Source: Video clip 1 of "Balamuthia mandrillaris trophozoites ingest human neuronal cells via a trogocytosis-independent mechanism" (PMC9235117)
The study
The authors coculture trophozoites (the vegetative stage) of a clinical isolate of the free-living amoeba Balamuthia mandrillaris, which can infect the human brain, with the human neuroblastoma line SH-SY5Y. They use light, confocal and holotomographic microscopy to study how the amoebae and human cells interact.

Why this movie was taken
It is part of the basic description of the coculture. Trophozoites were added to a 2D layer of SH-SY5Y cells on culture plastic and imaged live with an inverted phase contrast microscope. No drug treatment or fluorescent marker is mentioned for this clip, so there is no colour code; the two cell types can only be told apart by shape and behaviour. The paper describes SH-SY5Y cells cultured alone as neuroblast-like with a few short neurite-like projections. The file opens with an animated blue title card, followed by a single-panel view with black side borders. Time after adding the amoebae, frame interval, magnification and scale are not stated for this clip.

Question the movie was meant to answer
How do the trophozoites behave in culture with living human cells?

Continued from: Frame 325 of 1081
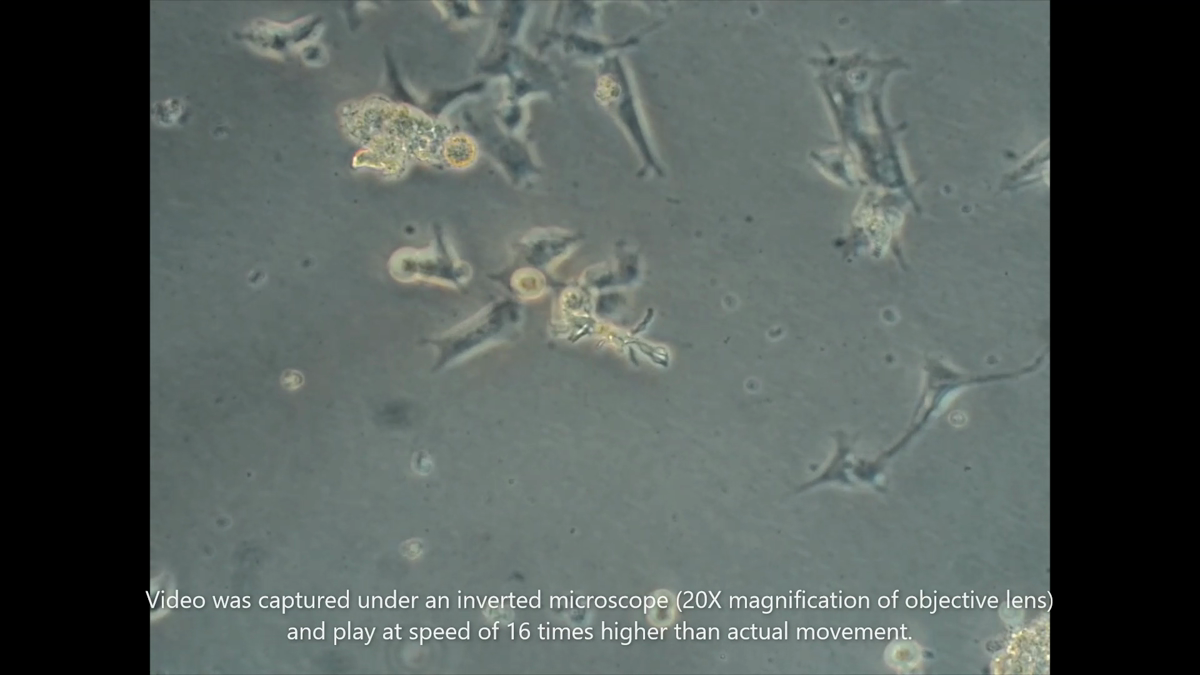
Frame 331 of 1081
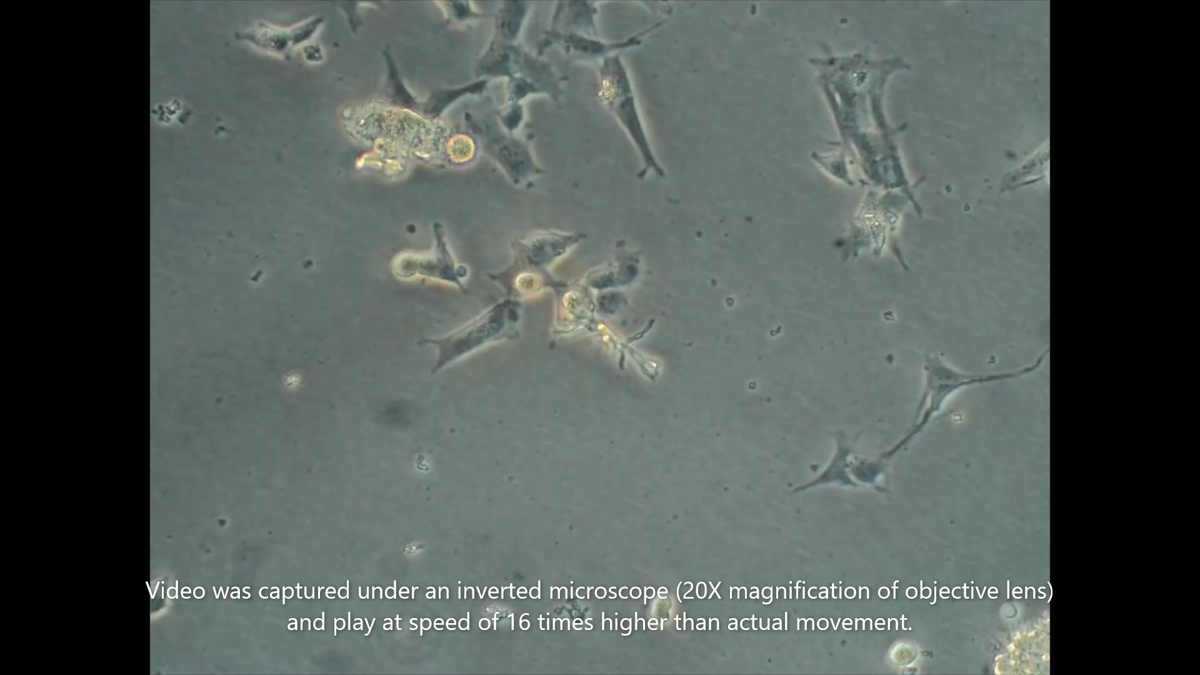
The trophozoite holds its contact with the central human cells and makes only small adjustments at its outer end. The looped tip narrows and swings slightly, while the dark side branch and the rear stay in place. After the larger rearrangements earlier, this looks like a brief slow phase, probably with actin remodelling confined to the tips while the rear stays anchored. A few seconds of real time is too short to tell whether the amoeba is feeding or merely attached.

The SH-SY5Y cells neither retract nor lyse. As focus sharpens late in the interval, their edges, internal granules and neurites become clearer and the halos shrink, supporting the earlier view that the brightening was optical. The sharper view also shows flat, dark processes extending from under the bright round body in the central group, so that body probably rests on or against an attached cell. The large granular mass changes slightly along its free lobe, but refocusing could explain this, so its identity remains open.

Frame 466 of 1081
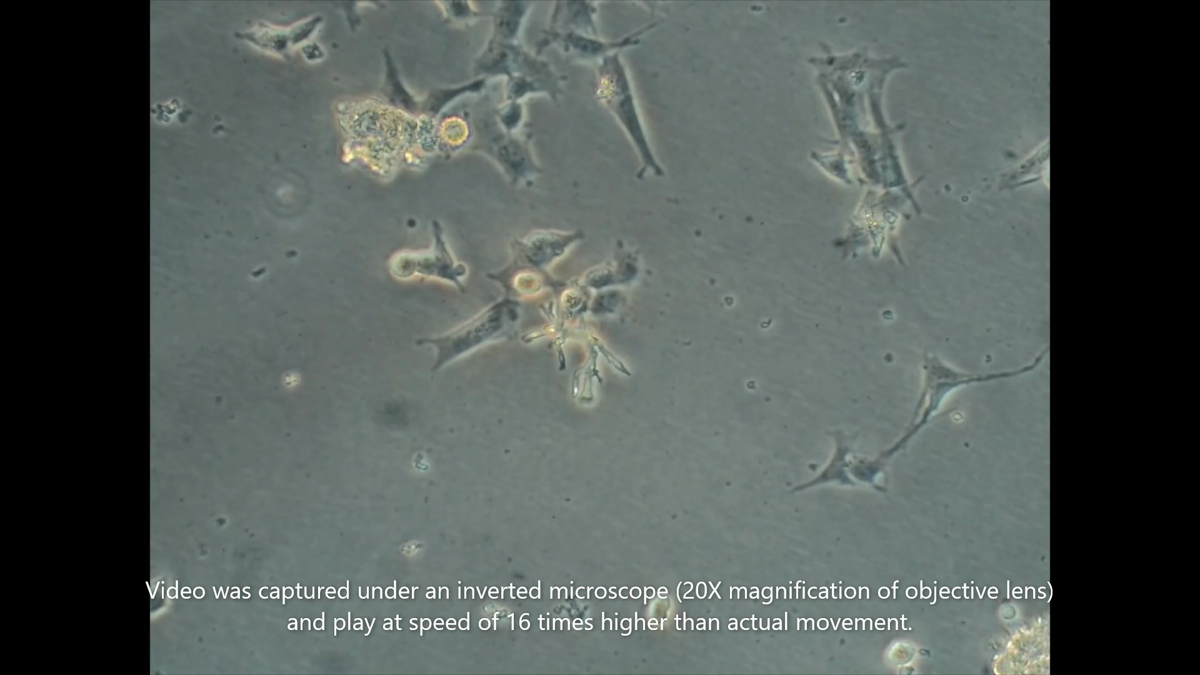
The trophozoite swings its active front around without releasing its contact with the central human cells. While its long outer arm narrows and slowly shortens, it first puts out branches at the group itself. These flank the round granular body on both sides and push toward the bright round SH-SY5Y-like cell, appearing to touch it, before drawing back. A new fan-tipped arm then extends over bare plastic in a different direction, with side branches reaching toward the elongated cell. Probably actomyosin contraction recovers cytoplasm from one arm and actin assembly spends it on the next, so the amoeba probes its surroundings from one anchorage.

The granular body is still in place once the flanking branches withdraw, so it is more likely a rounded human cell than part of the amoeba, and this embrace did not end in uptake.

The upper granular mass keeps reshaping, and the round body at its edge moves with it by more than half its own width. This favours one or more living amoebae over passive debris, though whether that round body is being pulled is uncertain. The flat SH-SY5Y cells neither retract nor lyse.

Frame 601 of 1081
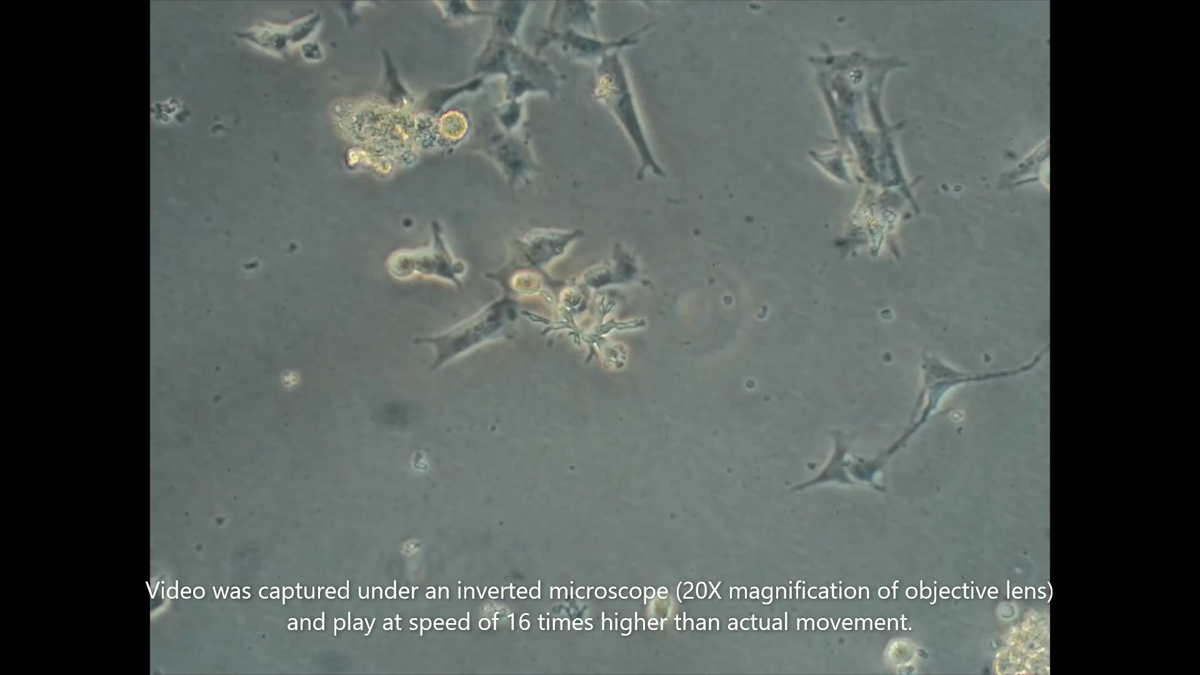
The trophozoite folds its exploring front back toward the human cells instead of crawling away. Its fan-tipped arm first swings sideways over bare plastic and splits into short forks. The arm then shortens, and the body becomes a thin, branched framework with a small rounded lobe at its outer end. New slender branches reach the lower dark cell of the central group, while others extend toward the bright round cell and the tip of the elongated cell. Local actin assembly probably builds each branch as contraction withdraws the outer arm, letting one amoeba probe several cells at once.

The branches now partly obscure the lower dark cell, but phase contrast cannot show whether they lie over or under it, and its disappearance from view is not evidence of ingestion. The round granular body stays put again, supporting its separate identity.

The upper granular mass keeps reshaping at its free lobe, but its neighbouring round body barely moves, weakening the idea of pulling. The other flat SH-SY5Y cells remain attached, without visible retraction or lysis.

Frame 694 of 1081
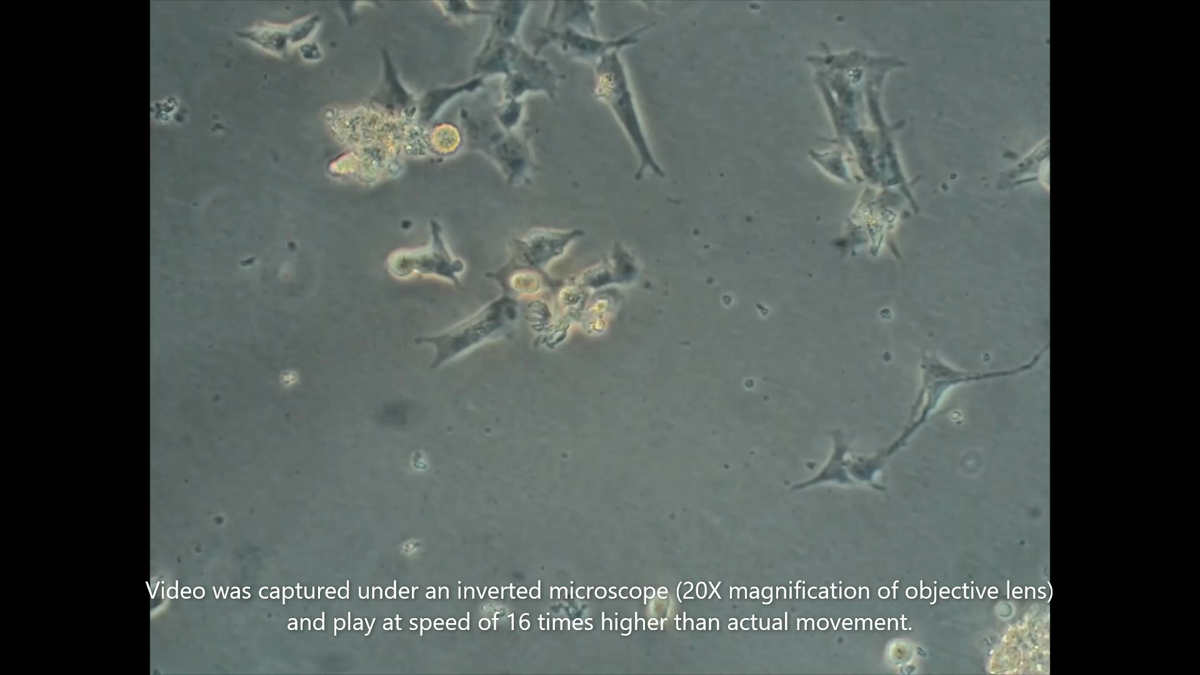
The trophozoite contracts and splits its active front, giving up its reach over bare plastic while keeping contact with the central human cells. It first draws in the outer lobe and the slender branch toward the bright round cell. It then gathers cytoplasm into two compact lobes on either side of the round granular body: one thick and refractile, the other a pleated fan of short branches that swings toward the elongated cell. Probably actomyosin contraction empties the long arms while actin assembly continues along the fan, turning the amoeba from distant probing to close contact. The granular body again stays put, so nothing shows engulfment.

The upper granular mass pushes a bright, tapering lobe outward, and its round neighbour shifts the same way, exposing more of the flat cell beside it. This revives the idea that the two are mechanically linked, which the last note had weakened, though active pulling remains unproven.

The flat SH-SY5Y cells stay spread, without visible retraction or lysis.

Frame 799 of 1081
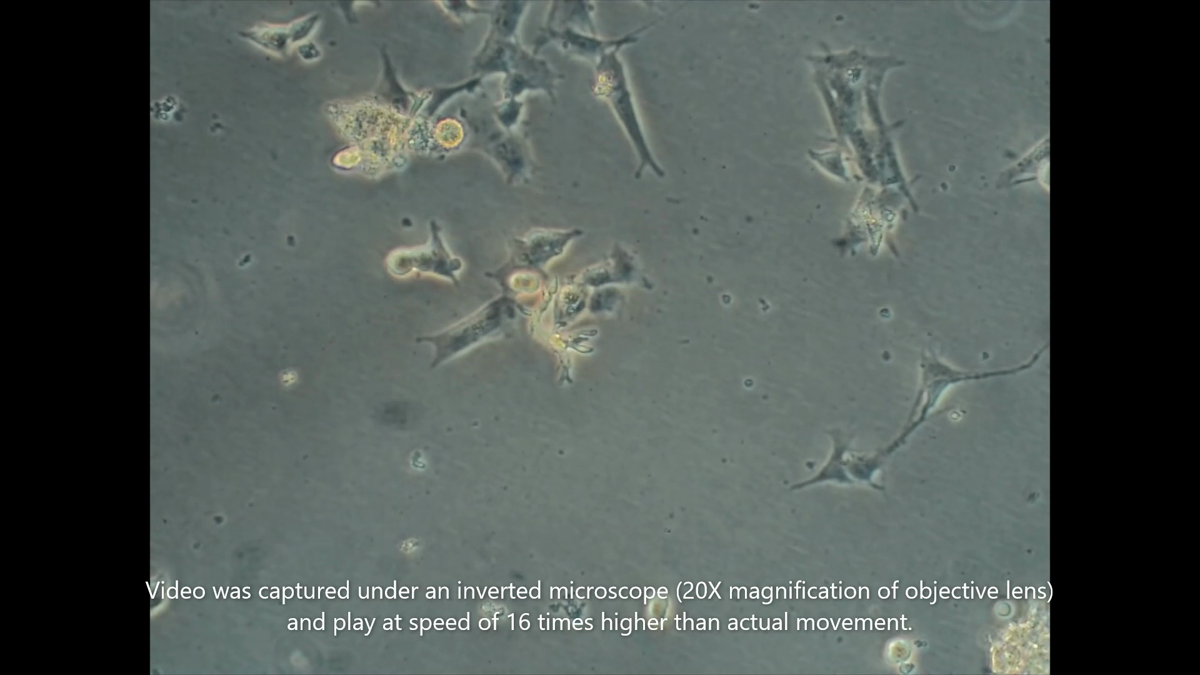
The trophozoite moves its cytoplasm across the central group and reaches out over bare plastic again, so the compact close-contact form was another temporary phase. Its thick refractile lobe first slides off the lower dark SH-SY5Y cell and joins the pleated fan, which opens into finger-like branches. The amoeba then extends a forked front outward and withdraws some branches facing the elongated cell, while a narrow, pointed pseudopod shoots up between the bright round cell and the granular body in about two seconds of real time. Probably actin assembly builds the new forks while contraction drives cytoplasm into them. Contact persists, but its position on the group has shifted.

The lower dark cell reappears intact in outline, so the earlier obscuring was not ingestion. The granular body again stays put, and nothing shows engulfment.

The upper granular mass rounds up its bright lobe and shifts slightly together with its round neighbour, supporting a mechanical link without proving pulling. A small flat cell beyond that mass draws in the tail at one end, with no amoeba visibly touching it. The other flat human cells remain spread, without visible retraction or lysis.

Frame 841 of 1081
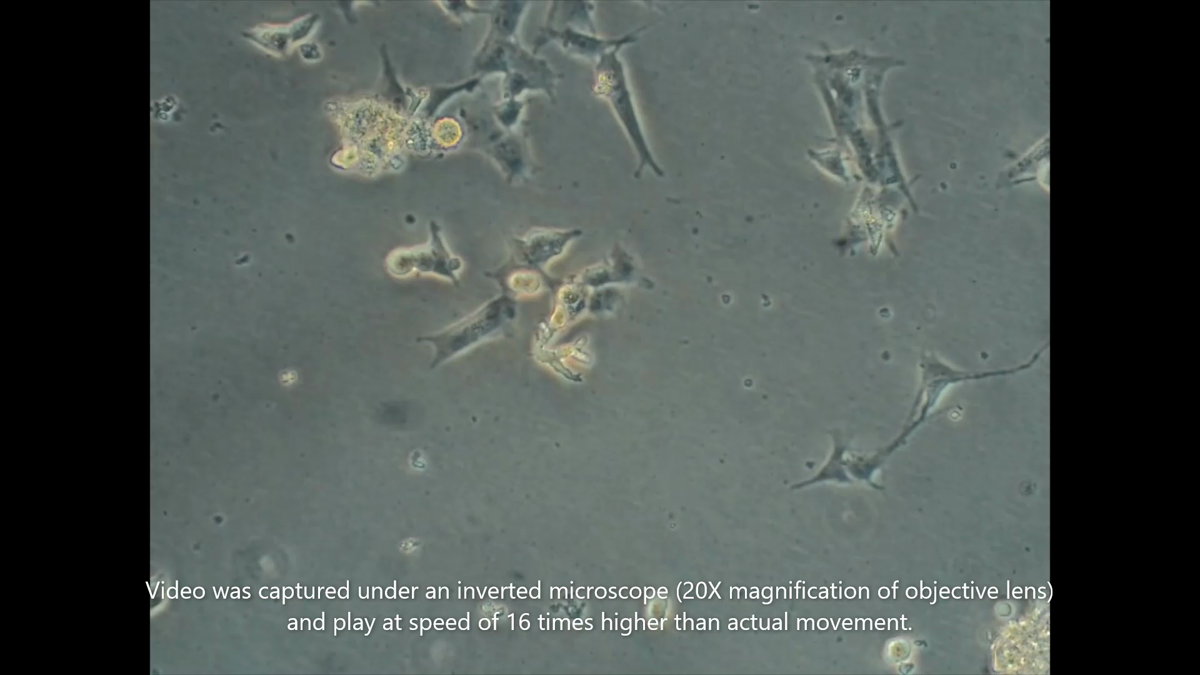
The trophozoite is pulling its rear off the central group, the closest it has come to leaving. The pointed pseudopod between the bright round cell and the granular body withdraws early, and the short fingers facing the elongated SH-SY5Y cell then shorten. Both human cells are left clear of the amoeba, with intact outlines. Its last visible link is a refractile oval lobe that appears beside the granular body and narrows into a short neck. Probably rear contraction is breaking weak adhesions and pressing cytoplasm forward, so these contacts look reversible.

The front gains little ground: its forks swing sideways and curl into a compact claw over bare plastic, so this is detachment more than forward crawling. The oval lobe could be the trailing rear or something carried by the amoeba; ingestion cannot be inferred, since the granular body remains in place.

The upper granular mass partly draws in its bright lobe while its round neighbour barely moves, adding little support for a mechanical link. The small flat cell beyond it goes on drawing in its tail; the other flat human cells stay spread.

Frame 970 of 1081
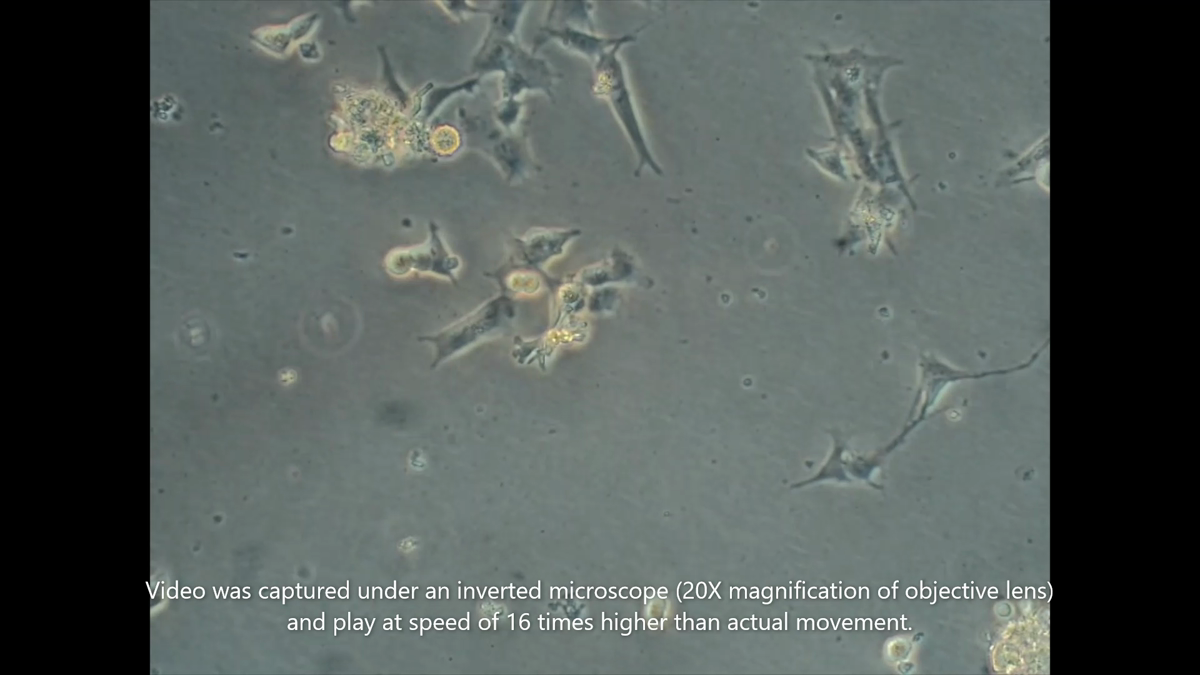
The trophozoite lets go of the granular body, then turns back to it. Early on, the refractile oval lobe slips off the granular body, swings to the outer side of the amoeba and, over about fifteen seconds of real time, flattens into a fork-tipped arm. That makes the lobe the amoeba's own cytoplasm and not ingested cargo. Its departure uncovers a dark, tapering process at the base of the granular body, probably part of a human cell. More slowly, the outer arm over bare plastic shortens, new fingers spread toward the elongated SH-SY5Y cell without clearly touching it, and a pale, slender pseudopod appears along the dark process, back toward the granular body. Probably rear contraction freed the old attachment while actin assembly chose a new front, so leaving one contact does not commit the amoeba to crawling away.

The bright round cell in the group lengthens and gains a waist. It is probably a human cell dividing, although a dying cell could look similar. The small flat cell beyond the upper mass finishes drawing in its tail and turns thicker and more refractile; the other flat cells hold. The upper granular mass keeps remodelling, and its round neighbour shifts by about a quarter of its own width.

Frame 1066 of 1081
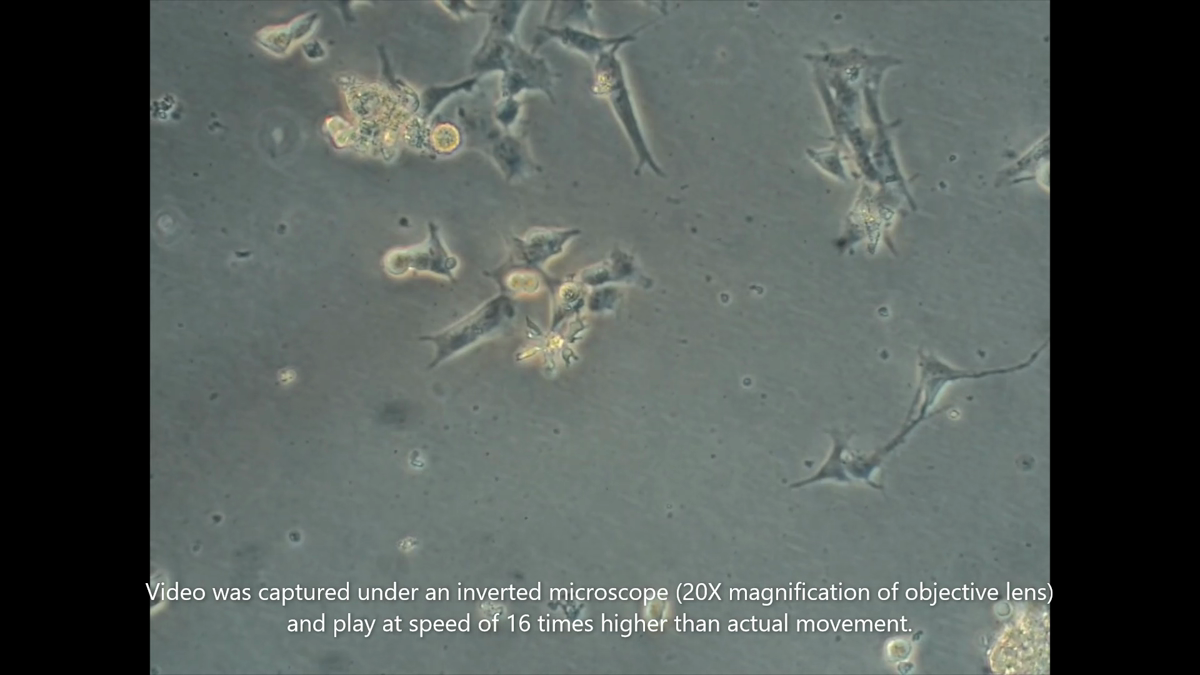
The trophozoite spreads its activity in all directions instead of choosing one front. It first fans fingers toward the elongated SH-SY5Y cell, then draws its body inward and becomes a star of short, fork-tipped arms around a refractile centre, beside the central group. Probably actin assembly sustains several competing pseudopodia, while actomyosin gathers cytoplasm at the centre, so the amoeba probes widely with little net travel.

The pale strand leading to the granular body is drawn in early, which marks it as a pseudopod. The dark, tapering process beneath it becomes clear again and does not move, so that process more likely belongs to a human cell. Late in the interval, one slender branch reaches the foot of the granular body again, appearing to touch it.

The upper granular mass curls a hooked projection out of one edge, then rounds it into a lobe, and bends a finger on its other side. This strengthens the case that it contains living amoebae; its round neighbour barely moves.

Across the minutes recorded, the amoebae repeatedly probe, release and regain contact. The bright round cell keeps its waisted, two-lobed form, and the flat human cells stay attached without visible lysis, apart from the small one that has shortened. Slower damage or feeding remains untested here.

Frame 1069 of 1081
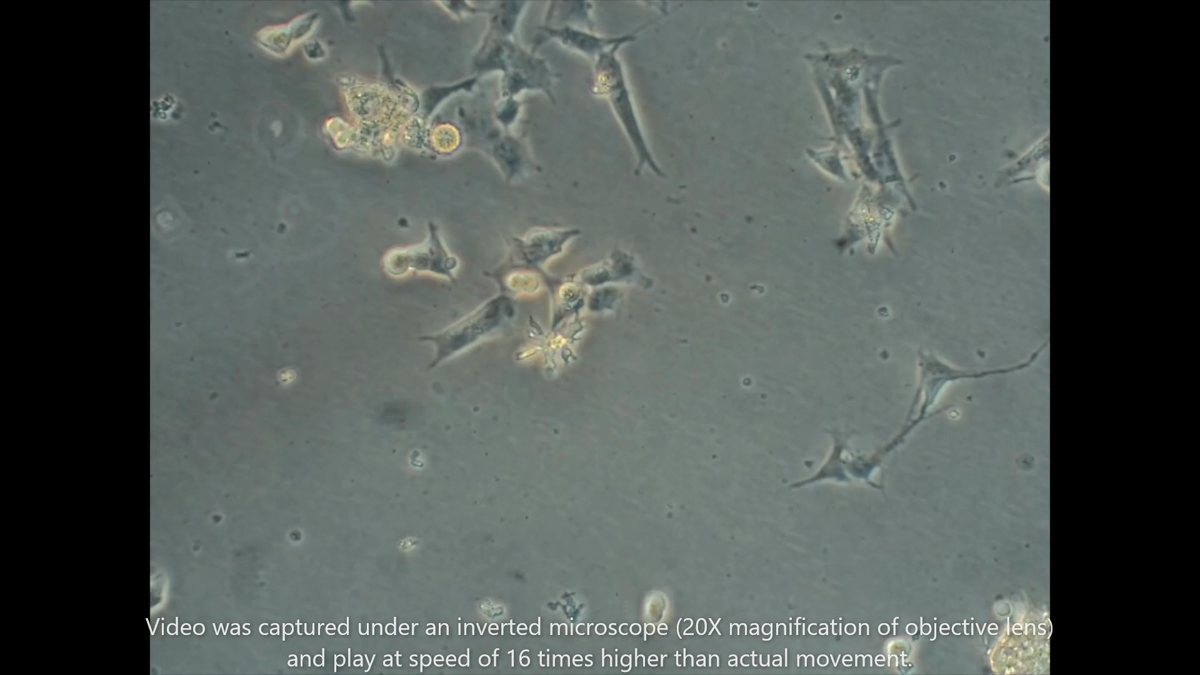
The trophozoite holds its star of fork-tipped arms beside the central group, with no pseudopod clearly advancing or withdrawing. At 16 times speed and an ordinary video rate, these three frames cover only a second or two of real time. The stillness therefore does not mean the amoeba has stopped probing; its earlier rearrangements took many seconds to minutes, and actin turnover probably continues within arms that keep their outline.

The flat SH-SY5Y cells, their neurites and the granular body also stay put, and the upper granular mass keeps its lobes. As the caption slides away, it uncovers a bright oval cell and small granular clusters on the sparse side. They could be rounded human cells, amoebae or debris, and without visible movement they cannot be assigned. Nothing here adds evidence for feeding or damage.

